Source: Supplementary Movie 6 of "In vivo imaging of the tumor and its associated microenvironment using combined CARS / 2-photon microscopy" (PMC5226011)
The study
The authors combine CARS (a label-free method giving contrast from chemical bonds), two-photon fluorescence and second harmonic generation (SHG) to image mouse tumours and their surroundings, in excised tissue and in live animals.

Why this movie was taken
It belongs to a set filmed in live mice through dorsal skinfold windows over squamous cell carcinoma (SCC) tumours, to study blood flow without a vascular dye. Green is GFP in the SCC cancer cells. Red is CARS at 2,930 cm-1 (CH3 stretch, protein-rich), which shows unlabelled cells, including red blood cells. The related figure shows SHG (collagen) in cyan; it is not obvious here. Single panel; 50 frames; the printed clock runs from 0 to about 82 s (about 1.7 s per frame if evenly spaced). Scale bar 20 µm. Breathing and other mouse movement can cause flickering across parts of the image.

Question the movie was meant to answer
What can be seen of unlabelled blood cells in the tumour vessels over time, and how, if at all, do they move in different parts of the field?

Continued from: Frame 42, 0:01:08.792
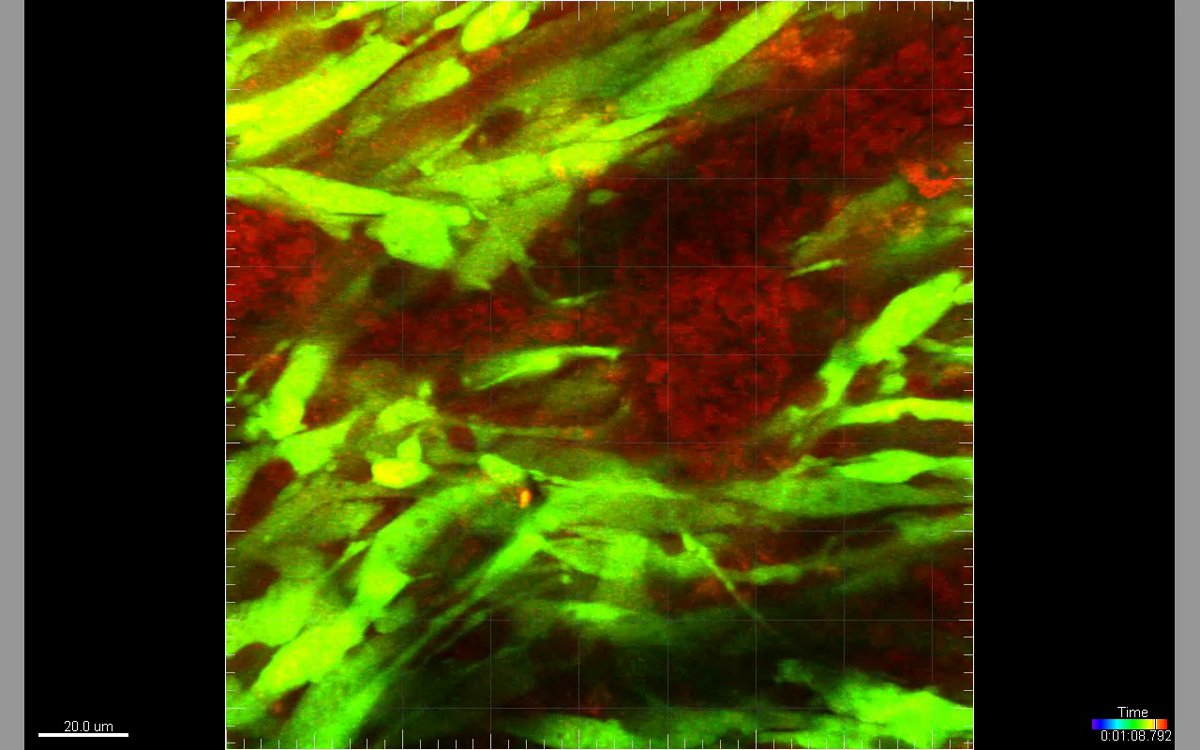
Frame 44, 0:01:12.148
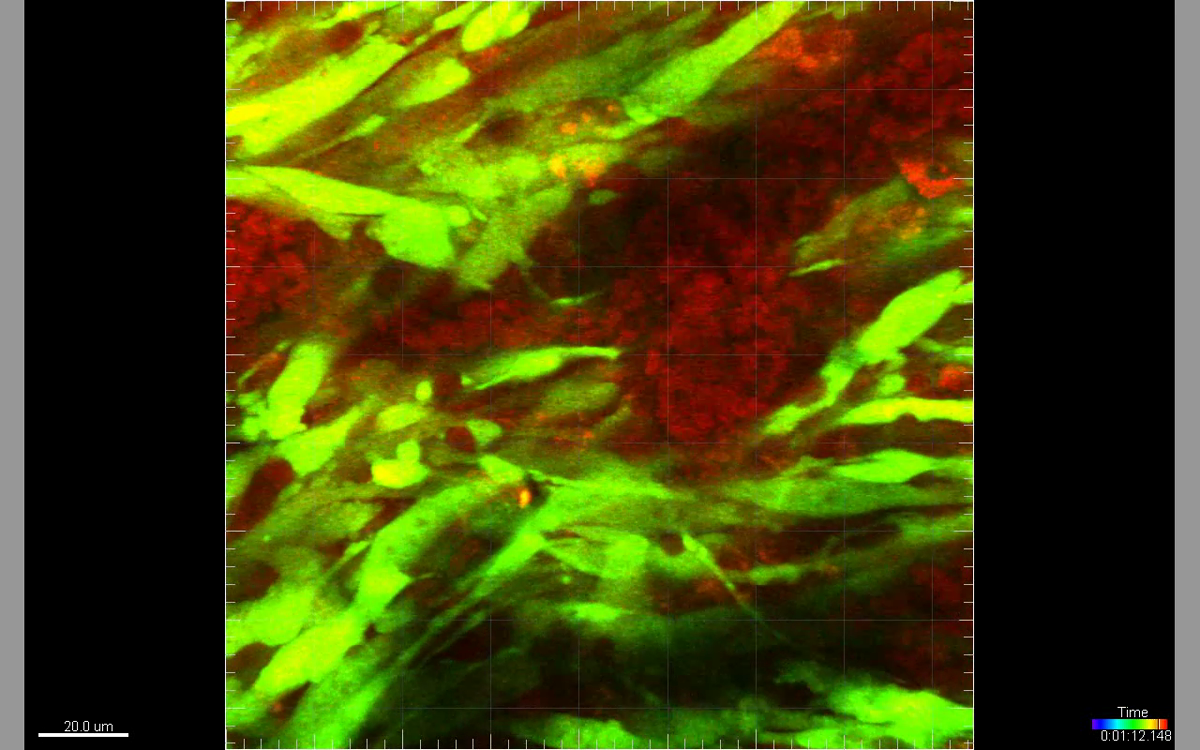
Red cells continue through the wide centre at about 2.5-2.7 µm/s and leave through the upper-right branch at 6-7 µm/s. The coarse clumps pack into a finer, more even mosaic within one frame, as the carcinoma cells to the right barely move, and rounded bodies then reappear in the upper half. A CARS-bright body on the left edge advances by about 4 µm between the last two images, in step with the blood beside it at about 2.7 µm/s, so it is carried with the stream and not held at the wall. The far-left blood reaches about 2 µm/s.

The upper-left carcinoma cells separate and their granular neighbours return within one frame, as before. In the last image, profiles below the leftward arm shrink or separate, while a GFP-bright cell extends at the column's lower right border and a CARS-bright body appears farther right. These changes share one level across the tissue, which supports a brief breathing displacement caught by the scan. The arm's sharper red-cell outlines lie near that level, so they do not show slower flow.

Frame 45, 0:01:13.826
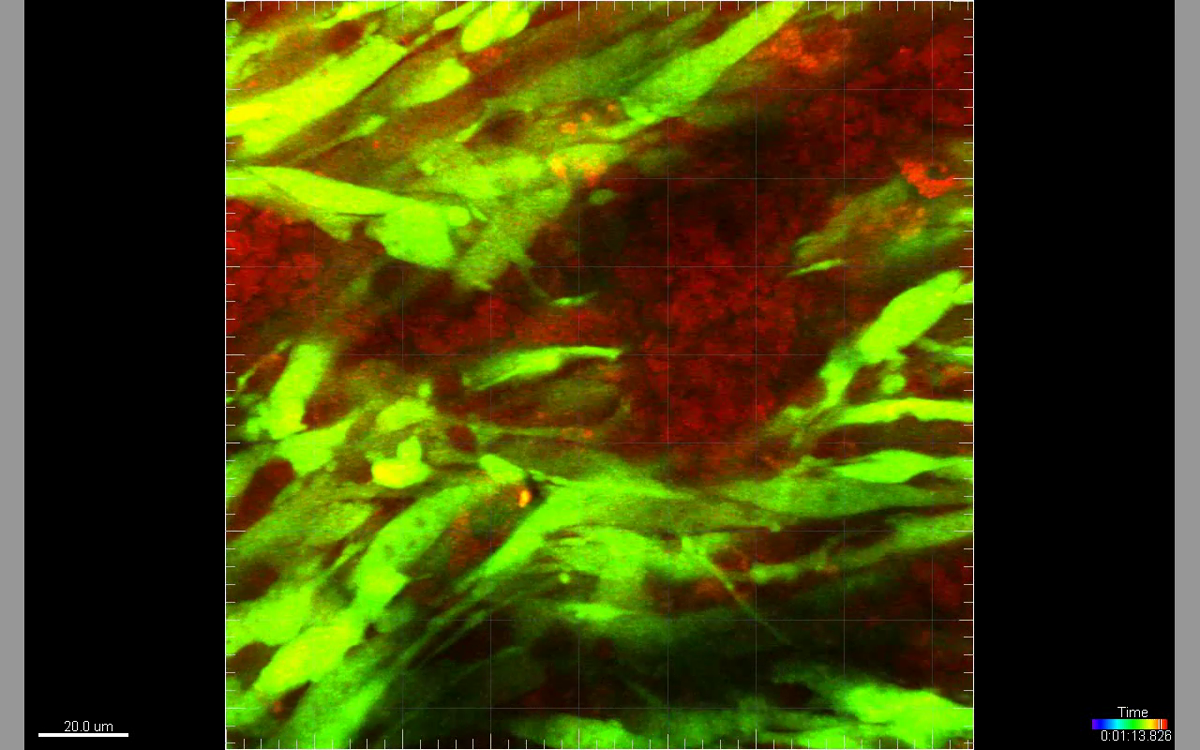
Red cells in the wide centre move slightly faster, at about 2.7-2.9 µm/s toward the upper-right branch. The rounded bodies in the column's upper half give way to a finer, patchier mosaic with small dark gaps. The far-left blood, at about 1.8 µm/s, and the upper-right branch, at about 6 µm/s, also look finer, although neither is faster than a moment before, so fine texture alone is a poor guide to speed. The carcinoma cells and granular cells along the upper-left border hold still, so displacement is a weak explanation at that level. The CARS-bright body near the column's left edge is no longer distinct, as expected of a cell moving on with the stream.

Farther down, the GFP-bright cell at the column's lower right border shrinks back and the CARS-bright body beyond it fades, reversing the last image's change, as expected of a brief breath. Profiles below the leftward arm also change. The arm's finer texture reaches nearly to the column, and its blood still advances toward it.

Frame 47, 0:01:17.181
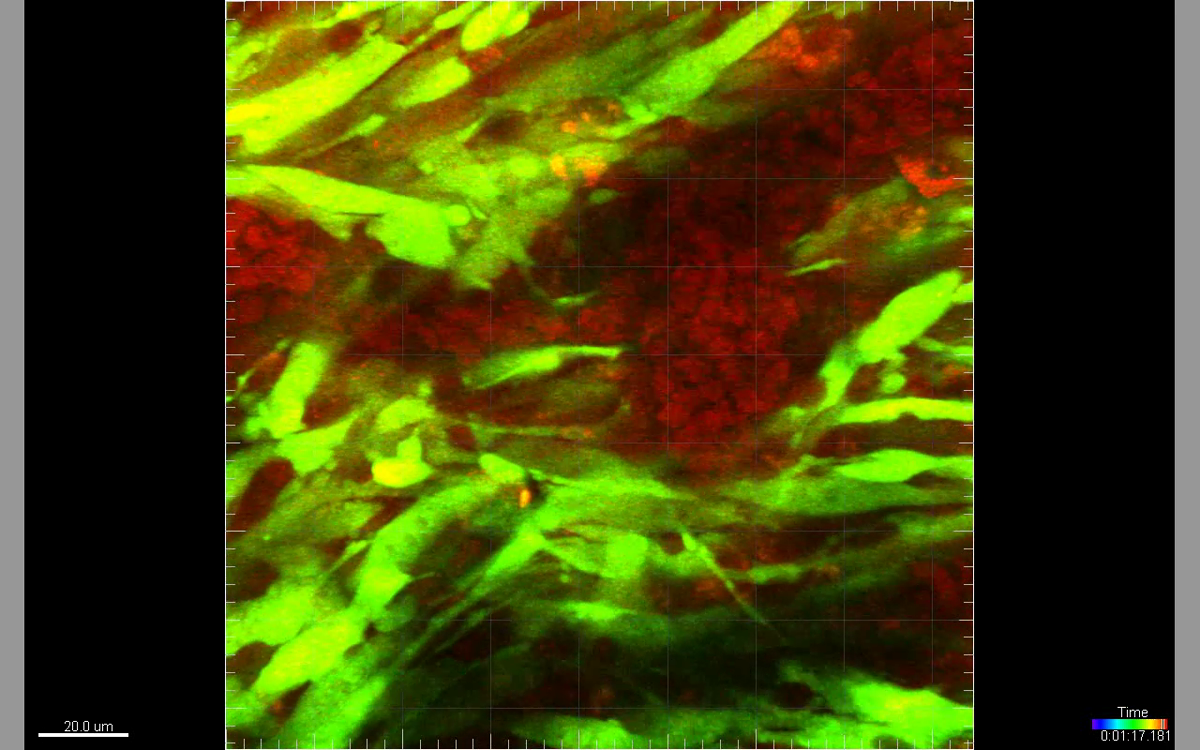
Red cells keep flowing through the wide centre, at about 2.5-2.8 µm/s, with no slowing. The column's patchy, fine mosaic first becomes more compact, then shows larger rounded outlines separated by thin dark gaps, while the carcinoma cells on both sides barely move. Larger outlines at a steady speed again point to varying packing or orientation of the cells.

The side streams behave differently. The upper-right branch eases from about 6 to 5.5 µm/s, and the far-left blood dips to about 1.2 µm/s before recovering to about 1.6. These are small, brief changes, so flow fluctuates modestly in parts of the network rather than falling everywhere. The ring-like cell beside the upper-right arm loses much of its dark centre in the last image, suggesting a slight depth change there.

Rounded cells also reach from the leftward arm nearly to the column, which modestly supports a junction. Deeper, a broad carcinoma profile separates into distinct strips and the CARS-bright material beside it fades within one frame, then both stay, as expected when displaced tissue returns to rest rather than from migration.

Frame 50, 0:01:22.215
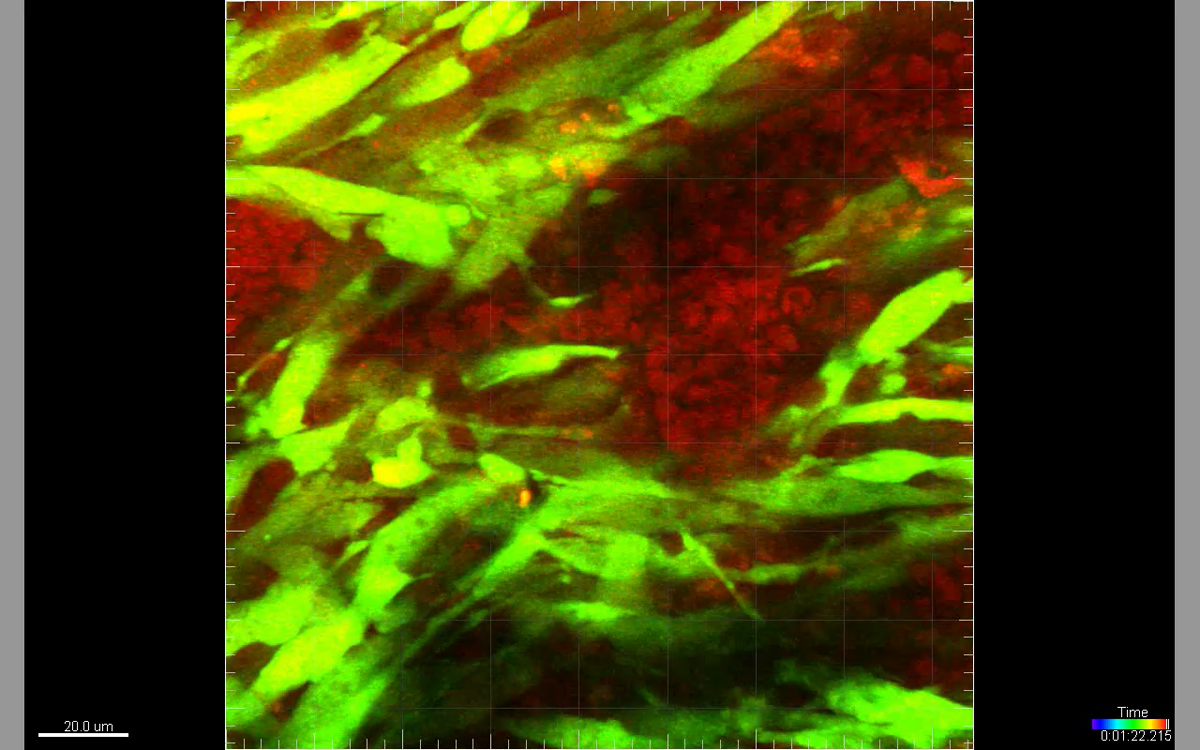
Red cells are still flowing as the movie ends, at about 2.5 µm/s through the wide centre and nearly 7 µm/s out through the upper-right branch. The far-left blood moves at about 2 µm/s. Both side regions are faster than at the start, when they moved at about 5 and 1 µm/s. In the centre, larger outlines blur into a finer mosaic, then give way to clumps with dark gaps, and finally to distinct rounded cells, while the carcinoma cells to the right barely move. One cell at the column's right edge shows a ring about 6-7 µm across, as expected of a biconcave disc seen face-on, with less haemoglobin at its thin centre. 

Rounded cells now nearly bridge the upper gap between arm and column. A GFP-positive strip appears beside the arm, and the ring also lies at this displaced level, so both may show a slightly different depth. The upper-left carcinoma cells merge and separate again, consistent with another breath.

Overall, blood from the far-left region and arm, and from the lower end of the centre, drains slowly toward the upper-right branch, at speeds that differ several-fold between parts.

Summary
GFP-labelled squamous carcinoma cells form spindle-shaped bundles around a wide space filled with crowded, CARS-bright red cells, probably a dilated, branching tumour vessel. Red cells flow through it continuously, slowly and in a constant direction from 0 to 82 s, inside a lumen that keeps its outline.

Blood creeps from the far-left region (about 1.3 µm/s) into the leftward arm (about 2.4 µm/s), and moves at roughly 5-7 µm/s in the arm's narrow end before turning along the column. Other blood enters at the column's lower end (about 3 µm/s), apparently from outside the focal plane, and crosses the wide centre at about 2.4 µm/s. Both streams head for the upper-right branch, where cells move at about 5.7 µm/s. Because cells advance about half a diameter or more between images, their mosaic looks reshuffled, but most of the change is forward movement, with gradual rearrangement over a few seconds.

One band of tissue per image changes profile and reverts, and its timing fits a displacement lasting about 0.2 s every 2 s, as expected of breathing. The carcinoma bundles showed no convincing migration.

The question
Answered for direction and in-plane speed. Unlabelled red cells are visible without dye and move in all the main parts, at speeds that differ several-fold: slow in the wide regions, faster in narrow ones. A second, dim stream under the deeper carcinoma bundle also moves, at about 1 µm/s. Across the column, speed is blunt in the core (about 2.5 µm/s) and falls to about 1.7 µm/s near the right margin. All are far below the 110-120 µm/s reported for muscle microvessels in mouse skinfold chambers [PMC5553939]. In another movie of this set, the blood in one vessel stays in place, so moving and nearly stalled vessels both occur in this set.

Over the movie, median speed rises from about 1.9 to 2.5 µm/s in the centre, from 4.9 to 6.5 µm/s in the upper-right branch and from 1.0 to 1.7 µm/s in the far-left blood; the arm changes little. The cause is not shown. Movement through the focal plane is not measured. The arm probably joins the column, because the flow directions turn together, but no open junction is seen.

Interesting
1. Coarse clumps at 17-22 s travel forward as units at the margins while the centre runs about a quarter slower than just before, then disperse as it speeds up. Reversible low-shear aggregation or varying haematocrit could explain this. Confidence in the movement is high, in aggregation low. Fast line scans with a plasma dye, while altering flow, would test it.

2. Some carcinoma cells lie very close to moving blood, and dark zones that do not move with the blood persist between arm and column and along the column's right side. Thin endothelium, stroma or incomplete wall could explain them. CD31 staining, a circulating dextran and a z-stack would distinguish these.

3. Granular cells and a ring-like cell, weak in or lacking GFP and CARS-bright, stay at the vessel margins throughout while red cells stream past. They could be perivascular macrophages or other stromal cells, and some granules might be lipid. Their residence is fairly sure, identity a guess. Macrophage reporters and CARS at the CH2 stretch would help.

